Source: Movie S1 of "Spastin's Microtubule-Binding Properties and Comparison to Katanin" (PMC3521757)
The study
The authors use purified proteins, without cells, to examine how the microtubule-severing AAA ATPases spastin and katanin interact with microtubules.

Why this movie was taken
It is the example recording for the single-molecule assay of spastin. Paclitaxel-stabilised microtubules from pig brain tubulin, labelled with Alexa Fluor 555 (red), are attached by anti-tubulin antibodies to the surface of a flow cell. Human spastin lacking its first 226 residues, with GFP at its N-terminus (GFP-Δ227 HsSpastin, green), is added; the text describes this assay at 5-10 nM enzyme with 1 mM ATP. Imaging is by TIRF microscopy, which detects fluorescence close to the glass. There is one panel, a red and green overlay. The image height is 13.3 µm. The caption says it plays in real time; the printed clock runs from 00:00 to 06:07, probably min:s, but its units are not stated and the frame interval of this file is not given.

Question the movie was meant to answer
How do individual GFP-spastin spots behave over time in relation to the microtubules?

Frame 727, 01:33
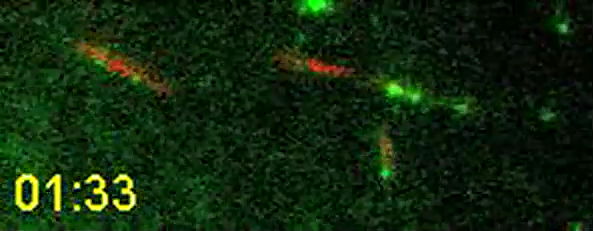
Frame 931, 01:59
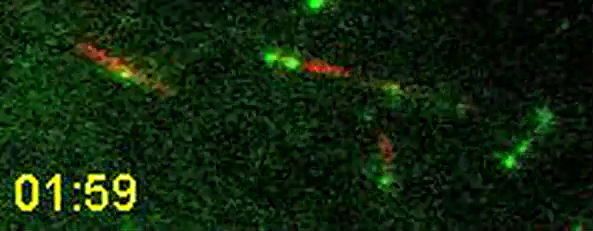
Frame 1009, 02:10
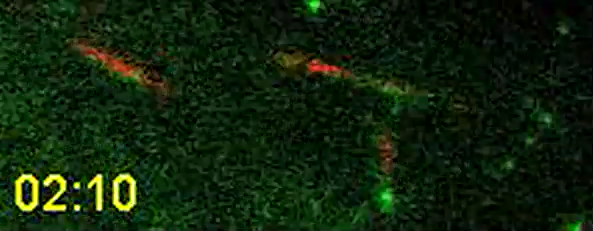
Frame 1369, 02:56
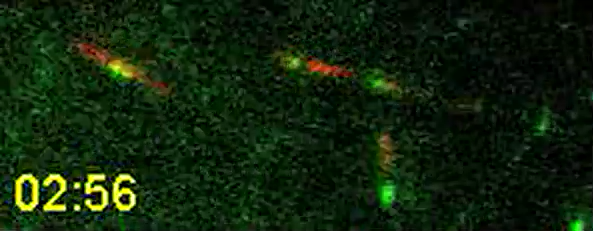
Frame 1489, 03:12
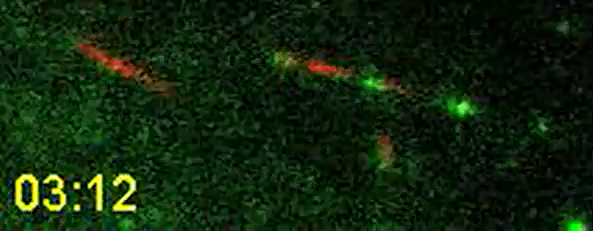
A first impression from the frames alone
Spastin outlines a track without visible tubulin that first appears after the movie starts. Seen: one site on the line is marked from about 01:15 and a row of three spots appears by 01:55. Spots or elongated signal return along the same line at 03:08, 03:20-03:30, 03:40-03:50 and 04:12-04:24, and one end is reoccupied at 05:14. No comparable row is seen in the first minute. Inference: this is probably a barely labelled microtubule. If the tubulin signal is one still image, a labelled microtubule or fragment that landed after that image would also be invisible, and could even be a severing product from elsewhere. The late first occupation makes this alternative worth testing.

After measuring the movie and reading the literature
An unseen filament settles, apparently already carrying spastin
In one movie, one line of spastin spots with no visible tubulin under it appeared in less than a second, nearly two minutes in, most likely because a loose microtubule already carrying spastin settled onto the glass after the tubulin picture had been taken.

Two things cannot be tested here: no label-free image exists, and the tubulin layer is not live. What follows rests on one event in one movie.

The observation is correct, and its timing is sharper than the reader could see. A straight 4.7 µm track beyond the second microtubule carries GFP-spastin later in the movie. For 114 s its body is empty: 0% of sampled frames contain a spot, while 6 of 6 stretches of the visible microtubules are occupied in 81-98% and never empty beyond 12 s. Between 114.6 and 115.3 s two body sites rise from background to about 100 grey levels together.

The long silence is the main evidence against a filament lying on the glass throughout. The authors' landing rate predicts 7-15 arrivals on the stretch in that time. The simultaneous start adds to this but is not proof: similar two-site jumps occur on visible microtubules in 3 of 4,496 steps, and once more on this track. That the very first occupation should be such a jump is still unlikely by chance. Afterwards spots wander along the line and return for four minutes, as on a filament. Signal is highest at the start and falls later, which fits a load carried in, though that is inference. I put late arrival at about 80%.

The absence of red does not show that the filament is unlabelled. Red on the visible microtubules stays constant for six minutes, so it is almost certainly one still image. A linear fit leaves some positive red after landing, but at equal green the line is no redder than before, and less red than two isolated GFP spots: leakage. The reader's 'barely labelled microtubule', if meant as present all along, is therefore disfavoured, and the reader's alternative, late landing, is favoured. A severing product is not needed: the text reports no severing at 5-10 nM and Figure S2 shows almost none at 150 nM, though S1 cannot test it.

A stationary spot marks the later upper end from about 72 s, suggesting that the filament was held there first. No trace of a swinging end was found, so this is only a lean.

The text and figures read do not report the event, and the one comparable movie, S2, shows no repeat. The nearest paper opened shows dynein capturing a loose microtubule (PMC3762337). Filaments settling in a flow cell are ordinary. The practical point is that a still tubulin overlay can make a late arrival look like off-lattice binding. Interest is low.

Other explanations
(a) Unlabelled or barely labelled microtubule on the glass throughout, filled by chance: about 7%. For: the lower MT3 binds spastin beyond its bright red part; multi-site jumps do occur elsewhere. Against: 114 s of silence. A filament on the glass whose binding was blocked until then is not separately excluded. 
(b) Filament held by one end from the start, swinging down: a sub-case of the best explanation; labelled or unlabelled cannot be told. 
(c) Fresh severing product: about 3%. The text says no severing at 5-10 nM, and Figure S2 shows a near-zero rate at 150 nM. Not testable in S1 because red is frozen. 
(d) String of aggregates without a filament: about 7%. For: single bright arrivals exist in S1 and S2. Against: return and wandering along one axis for minutes. 
(e) Splice, drift or focus change: about 3%. The clock is continuous, frame difference 13.2 (range 9.2-13.7), other-microtubule profile correlation 0.43 against median 0.50. Background rises from 31.4 to 42.0 and back to 31.8 over those frames, a one-frame fluctuation that does not explain a lasting line. The drift test (0.05 px or less) uses the still red layer, so it does not test stage drift in green.

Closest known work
PMC3521757 (source, passages and figures opened): same molecules and movie; reports diffusion and landing of single spots, and bundling by the E442Q mutant; no pre-loaded filament settling in what was read. 
PMC3762337 (dynein, passage opened) is the nearest published event: a loose transport microtubule is captured and aligned onto another microtubule by dynein. Same: a free filament caught during imaging. Differs: onto a microtubule, by a motor, and the filament is directly visible. 
PMC11451753 (IRM plus TIRF, passages opened): unlabelled microtubules seen label-free while GFP-EB1 marks tips; a method that would settle this case, no late landing. 
PMC6616649 (midzone bundles, passages opened): no matching landing event in them. 
Searches found no spastin-specific case. That loose or end-held microtubules settle in flow cells is general laboratory knowledge, uncited. What is left as new is only this single instance with spastin on board.

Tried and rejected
Simultaneous arrival as sole proof: rejected, because the same jump test fires on visible microtubules in 3 of 4,496 steps at threshold 60, 15 at 45 and 70 at 30 (this track: 2, 3 and 6 of 562). Tubulin red under the line: not found once matched for green. Swinging free end before landing: off-line spots 0.46 per frame at 72-114 s against 0.98 and 0.59 earlier, no excess. The bright event on the left microtubule at 230 s: looks like one broad blob in frames but passes the two-site test over 30 px, so a second landing there is not excluded. Same event in S2: none seen.

